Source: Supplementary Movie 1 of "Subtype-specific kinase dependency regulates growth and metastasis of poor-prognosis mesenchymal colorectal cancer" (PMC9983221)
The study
The authors compare molecular subtypes of human colorectal cancer, using cultured cell lines, organoids and mice, and ask which kinases each subtype uses. One kinase studied is PAK2 (p21-activated kinase 2), already known to be linked to the actin cytoskeleton. HuTu-80 is one of their lines of the mesenchymal subtype, CMS4.

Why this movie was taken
To film actin and focal adhesions in living cells with and without PAK2. Left panel: wild-type HuTu-80 (WT). Right panel: HuTu-80 with PAK2 knocked out by CRISPR-Cas9 (PAK2 KO). Both carry Lifeact-GFP (green, labels actin filaments) and paxillin-mCherry (magenta, labels focal adhesions); overlap of the two looks white. Imaging is TIRF with a 60x oil objective, which shows only the part of the cell close to the glass. Cells were kept at 37 °C. One image every 30 s; the printed clock runs from 00:00 to 62:00 minutes. No scale bar is visible in the frames supplied.

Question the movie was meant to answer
Do the arrangement and movement of actin, and the position of focal adhesions, differ between cells with and without PAK2, and if so how?

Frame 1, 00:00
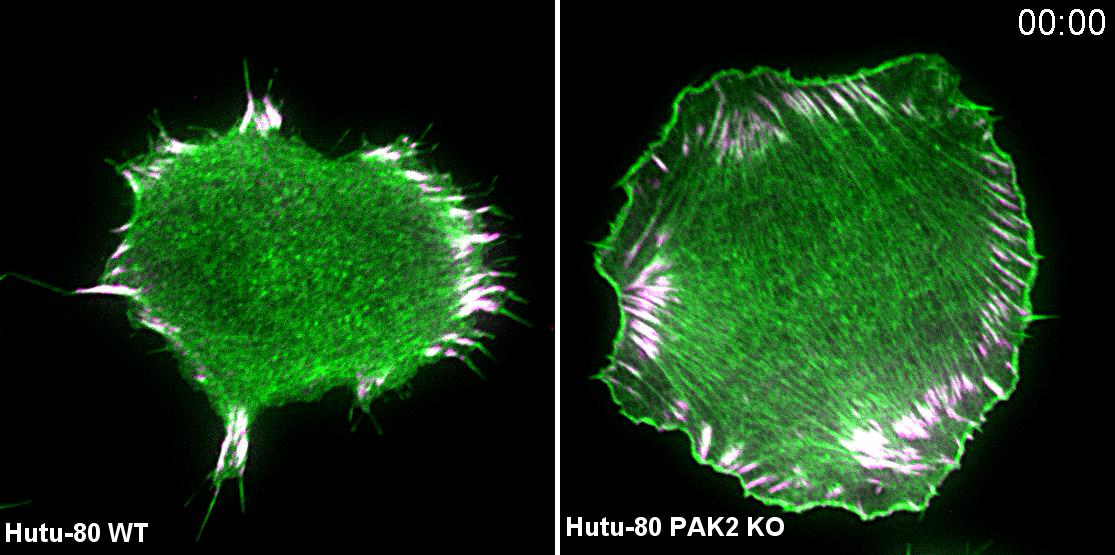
These cells grip the glass through focal adhesions, integrin-based plaques containing paxillin, which tie the substrate to actin filaments inside. Actin polymerising at the edge pushes the membrane outward, while myosin pulls on bundled filaments anchored at the adhesions, so spreading reflects a balance of push, pull and grip. PAK2 acts downstream of Rac and Cdc42, and in other cells PAKs tune filament turnover (via LIMK and cofilin), myosin activity and adhesion turnover. The movie asks what changes in this balance without PAK2.

The wild-type cell holds on at its very margin: paxillin and actin overlap in thick, radial adhesions in clusters and short projections, with thin actin spikes extending beyond them. These spikes could be filopodia or retraction fibres; only motion will tell. Its ventral actin is mostly a punctate meshwork with few long bundles.

The knockout cell is more broadly spread, assuming equal magnification. A nearly continuous thin actin rim outlines it, probably a lamellipodial edge, and many adhesions sit behind that rim, anchoring fine stress fibres that run across the base. PAK2 therefore may normally limit stress-fibre assembly or broad lamellipodia, but this is one cell per genotype, and a still frame cannot show dynamics.

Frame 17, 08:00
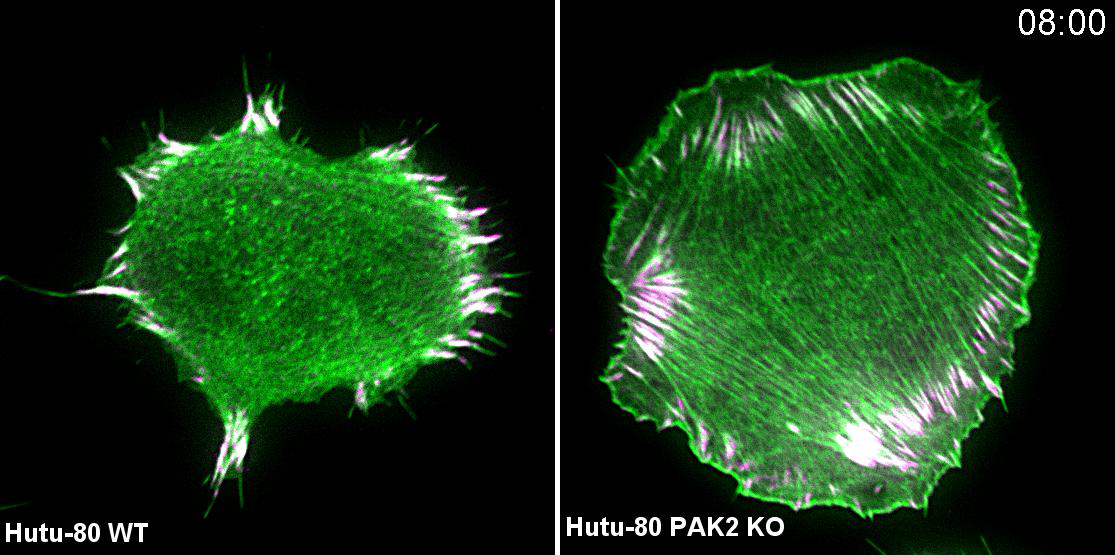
Both cells hold their ground while remodelling actin locally, but they remodel different structures. The wild-type cell keeps nearly all its marginal adhesions in place, so its outline barely moves. Beyond them, its thin spikes lengthen, shorten and swing within minutes, and those below its lower projection have shortened. Because these changes occur without retreat of the cell body, many spikes are probably filopodia. The long left spike largely drops out of view at about 05:00 and is visible along its length again by 08:00, so it either regrew or moved off the glass and back. Its ventral actin puncta keep rearranging without building bundles.

The knockout cell's stress fibres sharpen slightly inside its right and upper margins, while those between the left and lower clusters are hardly stronger than at the start. Myosin tension could be aligning filaments there, although a flatter base would also make fibres clearer in TIRF. Along its lower margin, small paxillin plaques shrink and fragment, so adhesions can still disassemble without PAK2. Its actin rim ruffles and becomes more jagged, with little net advance.

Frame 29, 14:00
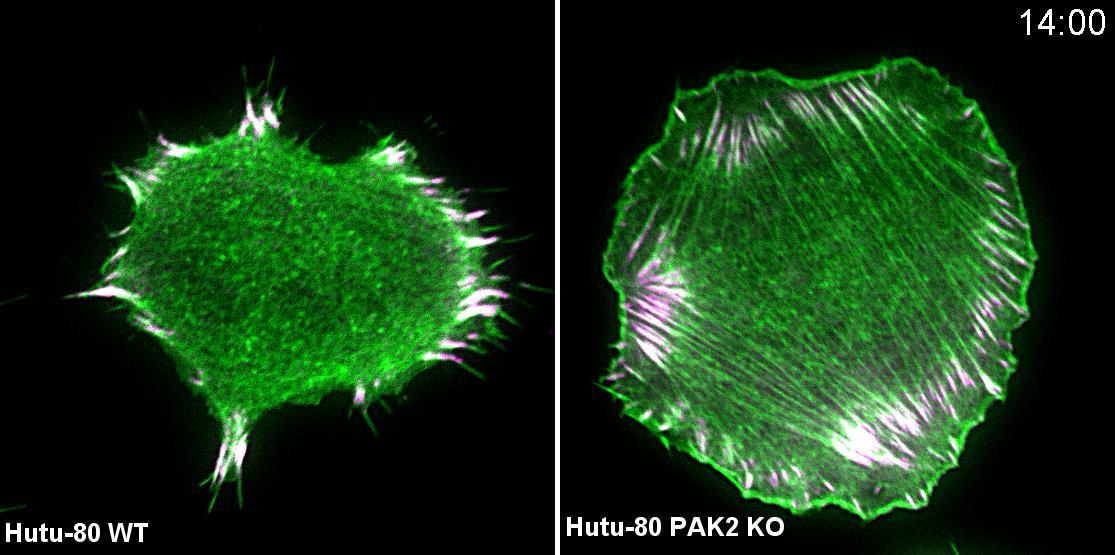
The knockout cell is turning over its small peripheral adhesions while keeping its large ones. New paxillin plaques appear just inside the lower-left rim from about 10:00 as actin there bulges slightly outward, probably nascent adhesions forming under short-lived protrusion. Meanwhile, a small inner plaque beside the brightest lower cluster fades over about five minutes. Fine stress fibres between the left and lower clusters are only just beginning to stand out, and some appear to span both. Fibres anchored at both ends could carry myosin tension, which would help keep these clusters large, but the clusters barely move, so any pull is balanced by grip.

The wild-type cell still keeps its adhesions at the outer margin and its base free of long bundles. Its spikes grow out along the right margin and at the top, strengthening the filopodia reading. The long left spike loses the section next to its basal adhesion at about 10:30, and again at 13:30 to 14:00, while a tapering outer piece stays visible. The shaft has therefore probably lifted beyond TIRF range there rather than retracted.

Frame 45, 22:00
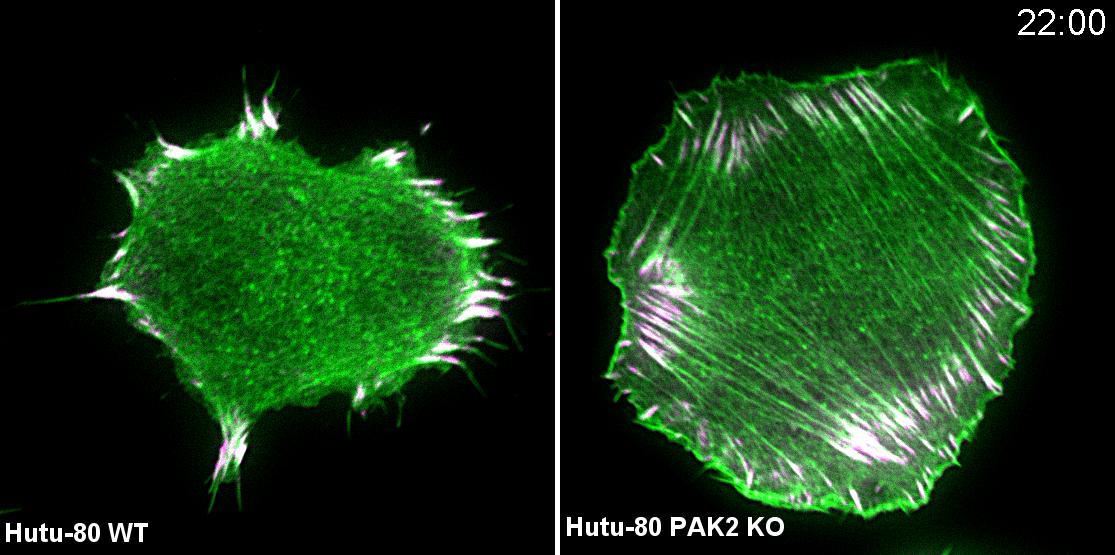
The wild-type cell keeps its ventral actin in rapid flux. A patch of bright puncta forms near its lower-right base by 15:30 and is gone within a minute, and later puncta concentrate more centrally. Lacking paxillin, these are probably short-lived Arp2/3-type assemblies, perhaps endocytic sites or local actin waves, rather than adhesions. The left spike is visible along much of its length at 16:00, vanishes within a minute and is in view again from 20:00 to 22:00. Such abrupt switching fits a shaft leaving and re-entering TIRF range better than growth. At the upper right, a spike extends from 19:30, and at 20:30 a paxillin spot sits partway along it with actin continuing beyond. The shaft then fades, leaving the spot, so this is a contact on the shaft rather than at its tip.

The knockout cell coarsens its spanning stress fibres, while the clipped mass of its left cluster opens into separate streaks, especially on the inner side. An upper-right adhesion enlarges and a smaller neighbour appears beside it at about 16:00 to 18:00. Along the lower rim, older fragments have largely gone and a few new, elongated plaques point along the stress fibres. Adhesion growth and loss continue without PAK2, while remaining anchors hold the outline nearly fixed.

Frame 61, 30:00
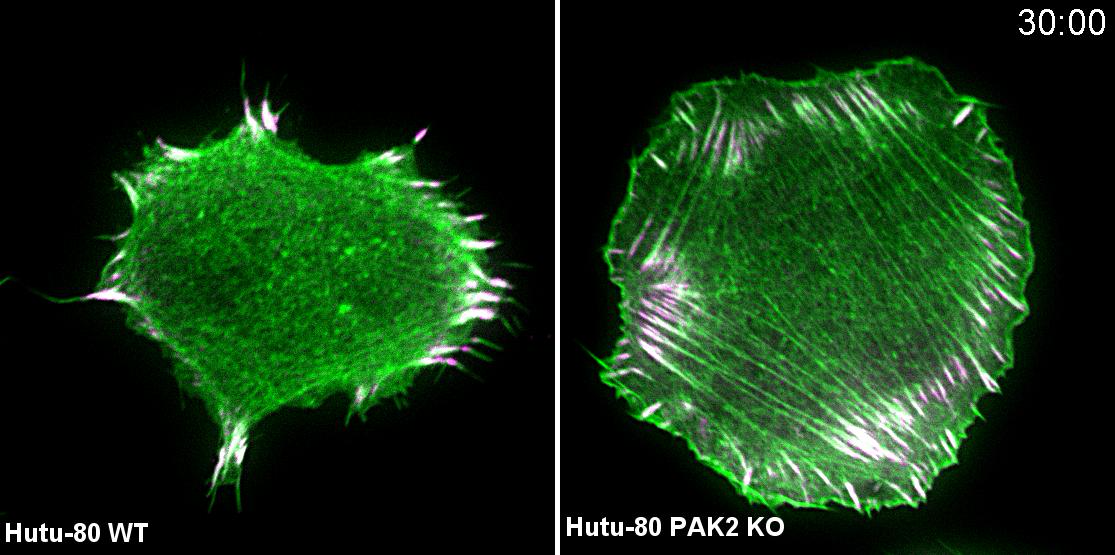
The wild-type cell turns a filopodial contact into a lasting adhesion. The paxillin spot beyond its upper-right margin persists and grows to about one and a half times its 22:00 length. At 23:30 to 24:00 an actin shaft is visible on both sides of it, supporting a shaft adhesion. By about 27:00 to 29:00 actin reaches it from the cell, and at 30:00 a small fan of edge actin abuts its inner end, although the rest of the body has not advanced. In spreading fibroblasts, filopodial shaft adhesions mature when nearby lamellipodia advance and retract (PMC4167701), so edge actin arriving here may help this plaque mature. Ventral actin patches flare at a different place every minute or two, which fits short-lived assemblies better than one steadily travelling wave.

The knockout cell keeps its outline while its spanning stress fibres strengthen to about a quarter above their initial contrast, so a contractile array consolidates as its anchors change. Along the lower rim, new plaques lengthen in line with those fibres while inner fragments near the lower-left margin fade. A small upper-left plaque strengthens behind the rim. Short spikes project from the lower-left corner at 30:00, so such protrusions do not strictly require PAK2.

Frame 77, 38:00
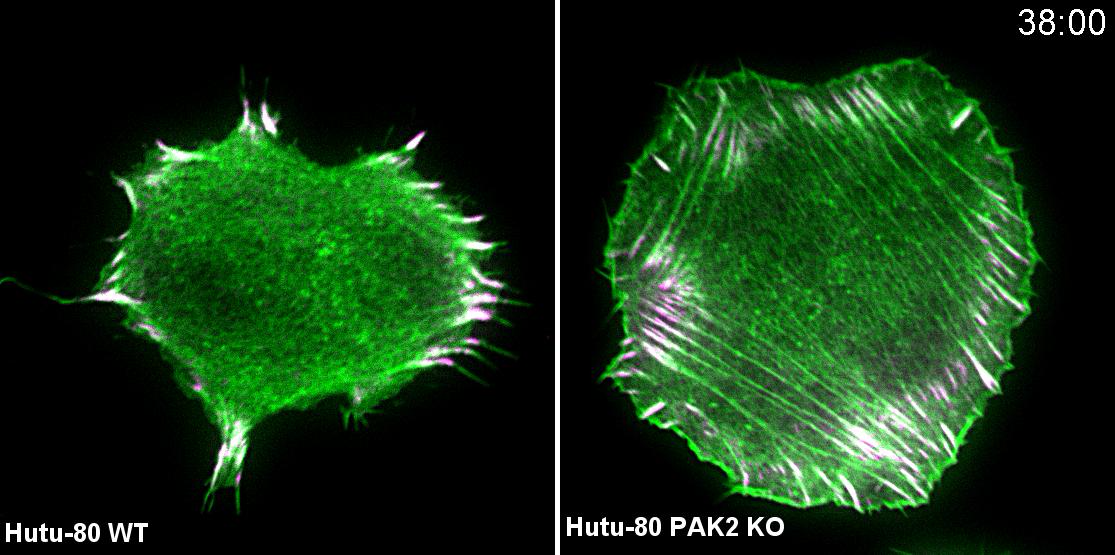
The knockout cell keeps its contractile array while its edge stays active. Stress fibres still span the left and lower clusters, but they strengthen no further, suggesting that bundle growth has reached a balance. The lower cluster keeps thinning from a nearly solid mass into separate streaks while its total paxillin changes little, so its anchors are reorganised rather than simply lost. Along the lower rim, a row of long plaques now lies parallel to the stress fibres, probably organised by the same line of pull. Short actin spikes come and go along the lower-left rim, usually within a couple of minutes, and actin puncta cluster briefly beneath the cell at 35:30. Such puncta are therefore not unique to the wild-type cell.

The wild-type cell strengthens the actin link to its upper-right plaque, which keeps lengthening, while a small lower-right adhesion weakens. Its long left spike dims in its middle section from about 31:30 to 34:00 while actin farther out stays visible, and is continuous again by 36:30 to 38:00. This again suggests a shaft leaving TIRF range, so the cycle does not favour a filopodium over a retraction fibre. Neither cell body migrates.

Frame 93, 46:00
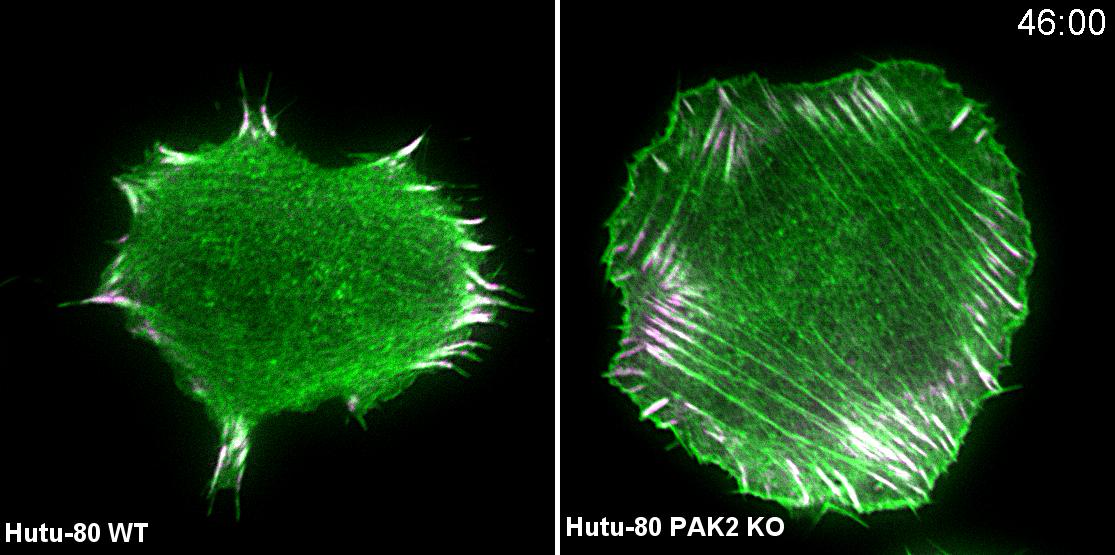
The knockout cell keeps its contractile array while replacing individual anchors. Stress fibres still span the left and lower clusters, and both clusters remain divided into paxillin streaks aligned with those fibres, as expected if tension organises adhesions along the line of pull. In the row running from the lower cluster toward the right margin, inner paxillin-rich plaques fade gradually, while the established upper-right plaque and its smaller neighbour persist. The long plaques along the lower rim also persist, some reaching almost to the rim. Adhesion gain and loss let the outline hold although rim spikes still come and go within minutes.

The wild-type cell keeps its adhesions at the margin, and by about 44:00 paxillin in its upper-right plaque has become continuous with the adhesion at the edge, probably a reinforced anchor. The plaque has slid slightly inward as it lengthened, as expected if the cell pulls on it. Its long left spike loses its middle section first, at about 40:30, while a distal piece remains visible, again fitting a shaft that lifts beyond TIRF range.

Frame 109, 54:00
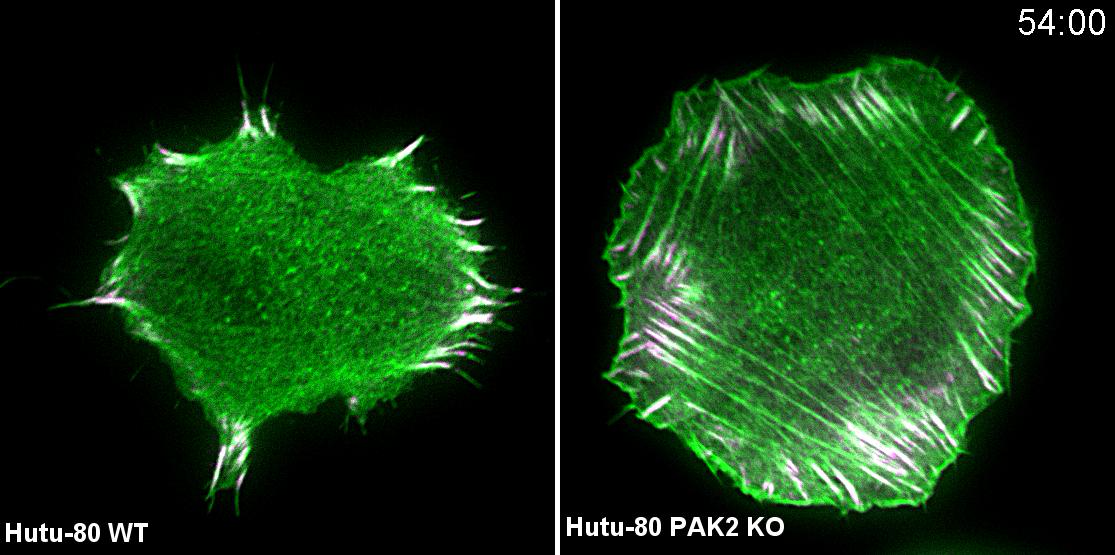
The knockout cell keeps its contractile array while renewing adhesions beneath it. Just inside the lower rim, tiny paxillin spots appear at about 50:00 between two older plaques and brighten into a short pair by 54:00, probably nascent adhesions stabilised by new actin. The long plaque beside them loses actin relative to paxillin and then begins to break up, as expected if losing its actin link, and so its load, promotes disassembly. Near the lower-left corner, a plaque at the rim elongates inward until it meets the left cluster. Stress fibres still span the left and lower clusters. Ventral puncta flare in a patch at 47:30 and re-form close to the same place between 49:00 and 51:00, so this site is repeatedly active. Puncta thus occur in both cells, and the clearer difference is stress fibres.

The wild-type cell keeps its marginal anchors and makes another distal contact: a right-hand spike lengthens by 51:30 and carries paxillin near its tip at 54:00. This resembles the earlier upper-right contact, but whether it will mature is unknown.

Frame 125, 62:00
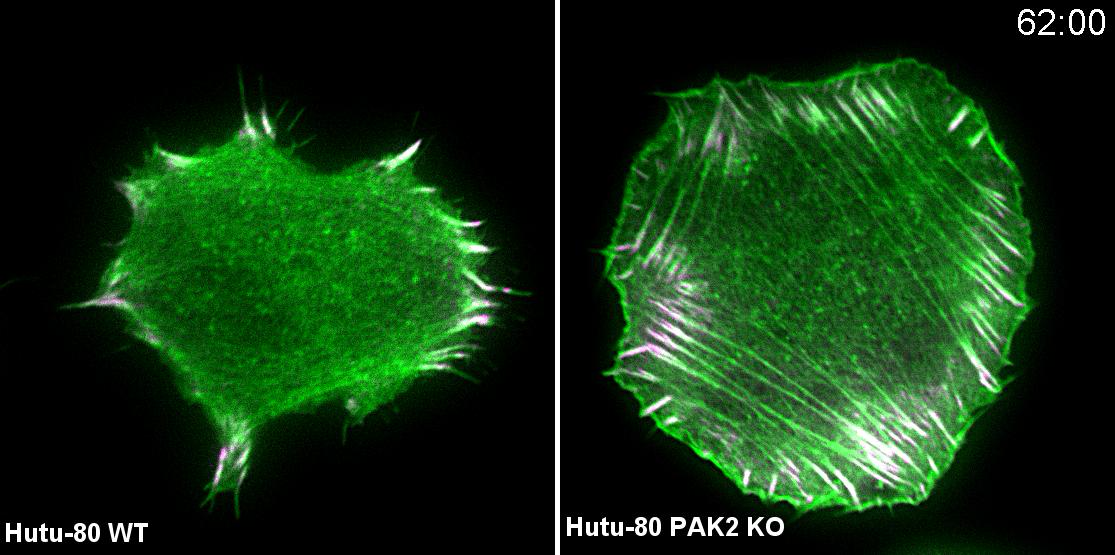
The knockout cell keeps rebuilding its edge anchors while its contractile array persists. A faint paxillin spot beside the new pair on the lower rim lengthens into a plaque by about 58:00 and lasts, so a row of short adhesions now lines that edge, while the neighbouring long plaque thins. Nascent adhesions are probably maturing under load as older ones release it. Stress fibres still span the left and lower clusters.

The wild-type cell holds its outline, and its lower-right plaques narrow before 60:00. The wild-type panel loses focus from 60:00, so the fainter upper-left adhesion at the end cannot be read as disassembly. Its right-hand distal contact keeps a small paxillin spot with actin now extending beyond it, but does not become a plaque. Thin spikes still grow at the top.

Over the hour, neither cell migrates and both turn over adhesions, the knockout more. The lasting contrast is architecture: marginal adhesions, many spikes and few long bundles with PAK2; a thin rim, adhesions mostly set behind it and spanning stress fibres without it. PAK2 may restrain stable bundling, but one cell per genotype cannot establish this.

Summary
Each cell balances actin-driven protrusion, myosin pull and integrin grip. Neither migrates in 62 minutes, and each footprint changes by only a few per cent, but both keep rebuilding actin and adhesions. The wild-type cell anchors at its margin, with many filopodium-like spikes beyond and a punctate, flickering ventral actin meshwork. One paxillin spot forms on a spike shaft at 20:30, elongates, meets edge actin by about 30:00 and merges with a marginal adhesion by 44:00.

The knockout cell keeps a thin actin rim with most adhesions behind it. Stress fibres between its left and lower clusters gain about a quarter in contrast, mainly from 14:00 to 30:00, then hold steady. Both clusters open into streaks, mostly by 38:00. Along the lower rim, old plaques fragment by 14:00, and a new row grows parallel to the stress fibres from about 14:00 to 38:00; further plaques form from 50:00 to 58:00. PAK2 loss leaves adhesion turnover possible; PAK2 probably influences how actin is organised between anchors.

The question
Largely yes for these two cells. Knockout adhesions lie roughly twice as far from the edge, although some approach the rim, and they anchor spanning stress fibres. The wild-type cell has several times as many spikes (typically about 30 against 7).

Movement differs too, but not in how far edges move, which is similar. Wild-type puncta blink with no net flow detectable at this frame rate, whereas some knockout fibres persist for tens of minutes and creep inward. Paxillin is rearranged more in the knockout: after 20 minutes about 50% of adhesion area is still occupied, against 61% in the wild type; after 50 minutes, 26% against 46%. The companion MDST8 recording also shows knockout adhesions deeper inside a broader actin band, but no spanning fibres. One knockout cell without rescue cannot assign causation to PAK2.

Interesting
First, a wild-type shaft contact matures ahead of its body. In fibroblasts such adhesions mature when lamellipodia advance and retract beside them (PMC4167701), and here edge actin also arrives. I am confident of the maturation, less of the spike's identity. Imaging myosin-X with paxillin, then inhibiting formins or myosin II, would test this.

Second, the knockout's fibres become clearer, though not demonstrably fewer, as its clusters separate into streaks. PAK2 can inhibit myosin light-chain kinase (PMC11676821) and was reported to suppress RhoA in lung carcinoma cells (PMC6868145), so losing it could raise contractility. A flattening base is an alternative. Traction force microscopy, labelled myosin light chain and blebbistatin would separate these, alongside rescue with active or kinase-dead PAK2.

Third, the knockout holds its outline while replacing more of its adhesions, so a stable shape need not mean stable anchors. PAK2 is enriched in focal adhesions of other cells (PMC6868145) and may help set adhesion lifetime. Confidence is moderate from one cell each; tracking plaques in many cells would test it.

